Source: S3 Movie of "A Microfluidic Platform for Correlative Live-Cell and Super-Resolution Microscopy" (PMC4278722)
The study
The authors grow BS-C-1 cells (African green monkey kidney) in a microfluidic chip, film their mitochondria live, then fix and immunostain the same cells automatically on the microscope for STORM super-resolution imaging. They compare how individual mitochondria behave in life with their size and protein distribution in the STORM image.

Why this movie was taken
It is a representative live recording of a single mitochondrion, at the centre of the frame, whose trajectory was tracked. Mitochondria are labelled with MitoTracker Orange (white in this single greyscale panel) and imaged by widefield epifluorescence with a 100x objective, in growth medium at 37°C, before fixation. Live movies were taken at 10 or 20 frames per second; which rate applies here is not stated. Playback is sped up 8 times. The frame is a 40 by 40 pixel crop; the camera pixel is 0.157 µm in the sample, so about 6 µm across if not rescaled. No clock or scale bar. Whether the cell is wild type or expresses GFP-tubulin is not stated.

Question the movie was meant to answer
How do the position and shape of the central mitochondrion behave over the recording?

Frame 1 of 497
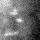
The central mitochondrion is a short, isolated organelle in the cytoplasm of a living BS-C-1 kidney cell, seen here before any motion can be judged. MitoTracker Orange accumulates in mitochondria because their inner membrane is electrically negative inside, so its clear signal suggests this one was energised when stained. If the crop is not rescaled, it is roughly 1 µm long, with a width close to the diffraction limit; cristae and true diameter are left to STORM.

Two neighbours share the field: a bent mitochondrion with a knob at one end, which could be one folded organelle or two touching, and a longer one, about 2 µm, with uneven, beaded signal. The diffuse glow on one side probably comes from out-of-focus mitochondria in thicker cytoplasm, and the dark opposite side is probably thinner, mitochondria-poor periphery.

In mammalian cells, kinesin and dynein carry mitochondria along microtubules, usually in runs broken by long pauses, while actin and other tethers hold them in place. Fusion and fission reset their length. The recording tests which behaviour the central mitochondrion shows: jiggling in place, directed runs, or bending and reshaping. For now it is separate from both neighbours and slightly elongated, with its long axis set obliquely; no microtubules are visible to show whether it lies along a track.

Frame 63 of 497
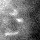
The central mitochondrion is holding its place, which fits a pause or tethered state rather than transport. Over about 3 to 6 s (if every recorded frame is kept), its body shifts by no more than roughly 0.1 µm and stays about 1 µm long. In other mammalian cells, motor-driven runs commonly reach several tenths of a micrometre per second, so a sustained run should have been obvious. Anchoring to the cytoskeleton or ER, or balanced opposing motors, could hold it; the frames cannot tell which. Its brightest part moves toward one end, but this is close to the frame-to-frame flicker, so I would not call it reshaping.

The bent neighbour repeatedly shows signal joining its knob to its lower arm around an open hook, favouring one curled mitochondrion over two touching, though overlap is still possible. The long mitochondrion also stays put. Its fine beads come and go with noise, but a shallow dimmer stretch past its middle holds steady over the interval, so that part is probably thinner, poorer in dye or slightly out of focus. The signal never breaks there, so it is not constriction proceeding to fission.

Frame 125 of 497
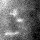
The central mitochondrion is still parked, so the pause or tethered state now spans about 6 to 12 s from the start (if every recorded frame is kept). Over this interval its centre stays within about 0.1 µm and it remains a separate body about 1 µm long, with no sustained run, fusion or division. Its long axis lies less obliquely in most of the later frames than at the start. That could be a small pivot, as thermal and motor-driven jostling of the cytoskeleton would produce in a loosely held organelle, but the tilt partly returns along the way, so it is near the noise limit. The compact outline midway does not last, so it is not lasting shortening.

The bent neighbour keeps its hook, with the knob and lower arm joined in most frames, further supporting one curled mitochondrion. The long mitochondrion also holds its position and gentle curve. With all three staying put, neither cytoplasmic flow nor stage drift is carrying them along noticeably.

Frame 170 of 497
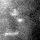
The central mitochondrion remains parked, extending the paused or tethered state to about 8 to 17 s from the start (if every recorded frame is kept). Its centre stays within about 0.1 µm, and it neither joins the bent neighbour nor divides. In most of these frames its signal is strongest in the half nearer the mitochondria-rich cytoplasm and fades into a fainter tip toward the darker side. Because this unevenness recurs, it may be partly real: the faint end could be thinner, hold less dye or tilt out of focus. It weakens at times, so it does not show directed extension.

The bent neighbour's two arms flicker in relative brightness but keep meeting at the same corner, most clearly midway as a continuous L, again favouring one curled mitochondrion. The long mitochondrion briefly looks notched, then continuous again within less than a second, which argues against fission. All three remain held locally, with only small jostling.

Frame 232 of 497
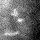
The bent neighbour is now reshaping: its lower arm, steady until about the start of this interval, shortens and loses roughly 40% of its contrast, while the organelle's total signal holds. It therefore seems to be drawing the arm into or against its body, or turning it in depth, rather than losing dye or shedding a piece. It is still a hook in most frames; the upper arm looks split into two strands in the last, which one noisy frame cannot establish.

The central mitochondrion is still parked, so its pause or tethered state now reaches about 12 to 23 s (if every recorded frame is kept). Its centre stays about 0.1 µm from where it began, with no run, contact or division. It averages about a tenth shorter than at the start at unchanged width, a small drawing-in or tilt in depth rather than rounding.

Strong illumination of dye-loaded mitochondria can make them swell or fragment. Neither the central nor the long mitochondrion shows this; the retracting arm keeps it possible for the bent one. Persistent signal does not prove steady membrane potential, since MitoTracker Orange can bind mitochondrial proteins covalently. The long mitochondrion keeps its place and gentle curve.

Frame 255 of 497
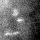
The bent neighbour completes its change from hook to compact body. Early in this interval its shortened lower arm almost disappears within about a second, leaving a broad, fairly evenly lit patch, once with a dimmer middle. Its total signal is about the same as before, so the arm has probably been drawn or folded into the body, or turned beneath it, rather than cut off; widefield cannot separate these. The two strands seen earlier may have been sides of a small loop or tight fold.

The central mitochondrion is still held in place, so its pause or tethered state now reaches about 13 to 25 s (if every recorded frame is kept). Its centre stays about 0.1 µm from its starting point, and its axis is now about 12° flatter than at the start. That fits a loosely anchored body pivoting slightly while its anchorage holds. Its sharper, slimmer outline in the last frame is not established elongation, because its average length is still slightly below that at the start.

The long mitochondrion stays put. Its mid-length gap deepens a shallow dim stretch that has been there throughout, so it is not evidence of fission.

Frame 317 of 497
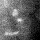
The central mitochondrion is still parked, so its pause or tethered state now spans about 16 to 32 s from the start (if every recorded frame is kept). Its centre drifts a few hundredths of a micrometre back toward its starting point, with no run or division. Its tip toward the darker side looks weak in some single frames, but over the interval the signal still tapers smoothly into it and the body is no shorter than just before. The compact look is therefore flicker or slight tilt, not shortening.

The bent neighbour's arm has not re-extended. It stays a filled or faintly ring-like body about 1 µm across, briefly a rounded patch with a slightly dimmer middle, then a compact oval. The change is therefore lasting on this time scale, which supports an arm folded or drawn in, or a persistent turn in depth, over random flicker.

The long mitochondrion's mid-length gap fades back to its usual shallow dim stretch within about a second, again arguing against fission. Its raised end has been present from the start, but its two halves now meet at a sharper angle than in the opening frames, so it is slowly bending.

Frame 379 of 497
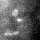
The central mitochondrion is still parked, so its pause or tethered state now reaches about 19 to 38 s (if every recorded frame is kept). Its centre stays within about 0.1 µm, with the faint tip toward the darker side still tapering from the body. Its axis has swung most of the way back toward its starting tilt, so the earlier flattening was a reversible rocking about its anchorage rather than a lasting pivot.

The bent neighbour has not put its arm back out. Averaged over about a second or more, its middle is slightly dimmer than its rim, as a tight loop would be. A swollen mitochondrion could look the same: uncoupled mitochondria elsewhere draw their tubular part into a globular, indented body that resembles a ring without fission or fusion (PMC5762872), and light can round up MitoTracker-loaded mitochondria (PMC8161535). Nothing here reports membrane potential, so either cause is a guess, and a turn in depth remains possible.

The long mitochondrion stays put while its bend sharpens a little further; its signal remains continuous.

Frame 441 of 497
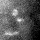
The central mitochondrion is still parked, so its pause or tethered state now reaches about 22 to 44 s from the start (if every recorded frame is kept). Its centre has returned to within a few hundredths of a micrometre of where it began, its axis is only slightly flatter than then, and its average length is almost what it was. Its earlier displacement, tilt and shortening have thus nearly reversed, as expected for a body jostled around a fixed hold. In the last frame its faint tip looks almost detached, but over the neighbouring frames the signal falls smoothly into the tip without a dip, so this is noise rather than fission.

The bent neighbour shows a slightly dimmer middle within a brighter rim, most clearly midway. This recurrence favours a loop or an indented, swollen body over simple blurring; whether ends have fused into a closed ring cannot be resolved.

The long mitochondrion bends further: its outer end stays raised while the other half has levelled out, so its curve is clearer than at the start. Its single-frame gaps still come and go.

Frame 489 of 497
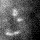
The central mitochondrion ends this interval still parked, with its pause or tethered state now covering about 24 to 49 s (if every recorded frame is kept). Its centre stays within about 0.1 µm, now edging slightly toward the bent neighbour, and its axis flattens again by about 5°. That second swing shows it rocks back and forth rather than settling in a new orientation. The tip that looked detached is continuous with the body, and no lasting gap separates them. There is confined jostling and no directed run; what holds it cannot be seen.

The bent neighbour keeps a slightly dimmer middle within a rim in most of these frames, including the last, and its arm does not reappear. A curled loop fits, but so does a globular, indented body that has taken its arm in, or a turn in depth. Light stress remains only a possible cause.

The long mitochondrion now has its sharpest bend so far. Its body is continuous in most frames, and the final faint notch lies within its usual shallow dim stretch.

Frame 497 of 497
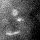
The central mitochondrion finishes the recording still parked; this last stretch lasts only about 0.4 to 0.8 s (if every recorded frame is kept), and its centre stays within about 0.1 µm. Its tip fades midway, leaving a compact body, then reappears in the last two frames as a faint spot beyond a slightly dim gap. Averaged over the last few frames it is only a shoulder on a falling signal, with no dip beyond noise. A thin or dye-poor end, or slight tilting in depth, explains it as well as a neck would; nothing here shows division, although widefield blur would hide a very narrow constriction.

The bent neighbour fills in briefly, then ends as a rounded rim with a dimmer middle. A curled loop and an indented, swollen body both remain possible. The long mitochondrion's notch fades and its raised end persists, so it is bent rather than divided.

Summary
Mitochondria in BS-C-1 cells take up MitoTracker Orange through their inner-membrane potential. In other mammalian cells, motors move them along microtubules in runs broken by pauses, tethers hold them, and fusion and fission remodel them. This recording lasts about 25 to 50 s if every recorded frame was kept. It could be longer: the companion movies hold only about six frames per second of stated live imaging, fewer than either camera rate.

The central mitochondrion, roughly 1 µm long, stayed parked throughout, through anchorage or balanced motor forces that the movie cannot separate. It wandered by about 0.1 µm and rocked through roughly 12°, both largely reversible.

Its bent neighbour changed most. It was a hook until about 8 to 17 s (frame 170), its lower arm then shortened and was almost gone by about 12 to 24 s (frame 240), and it stayed a rounded body with a slightly dimmer middle. The long mitochondrion kept its place and bent steadily. No directed run, fusion or fission was seen.

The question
The movie answers the question clearly for position and partly for shape. The central mitochondrion's centre stays within about 0.12 µm of its start. It moves about 0.1 µm toward the mitochondria-poor side by frames 126 to 255, then returns. That slow wander exceeds the measurement error in averaged frames. By comparison, a small round mitochondrion in the companion movie of fast movement covers up to about 1.8 µm in 50 frames. The long neighbour also holds its position, so a crop that followed the centre would not be hiding a run.

Its shape stays short. Its axis flattens from about 16° to 4° (frames 205 to 255), swings back to about 12° (frames 317 to 441), then flattens again. It averages about a tenth shorter in frames 170 to 232 and has nearly regained its length by frames 379 to 441. Apparent gaps before its tip (frames 441 and 497) do not survive averaging. Its true width is beyond widefield resolution.

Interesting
1. The bent neighbour takes in its arm between frames 170 and 240 while its total signal holds, then shows a dimmer middle. It could be folding into a loop, rounding into an indented body, or turning in depth. Uncoupled mitochondria elsewhere draw their tubule into such a globular body within minutes (PMC5762872), and light can round up MitoTracker-loaded ones (PMC8161535), but nothing here reports potential or damage. I am confident of the change, not its cause. Three-dimensional STORM of an outer-membrane protein, a live potential dye and lower light dose would test it.

2. The long mitochondrion bends gradually: the angle between its halves grows from about 6° (frames 1 to 63) to 18° (441 to 489). The direction is consistent, so slow cytoskeletal force is likelier than thermal flicker. In frog pigment cells, actin and vimentin increase mitochondrial bending (PMC10008531). I am confident of the bend, not of what drives it. Imaging these filaments, with brief latrunculin treatment, would test it.

3. Close neighbours behave differently: one retracts an arm, one bends, and one rocks in place. This could reflect local differences in tethering or forces. Imaging microtubules, actin and ER together, with brief nocodazole treatment, would test it.

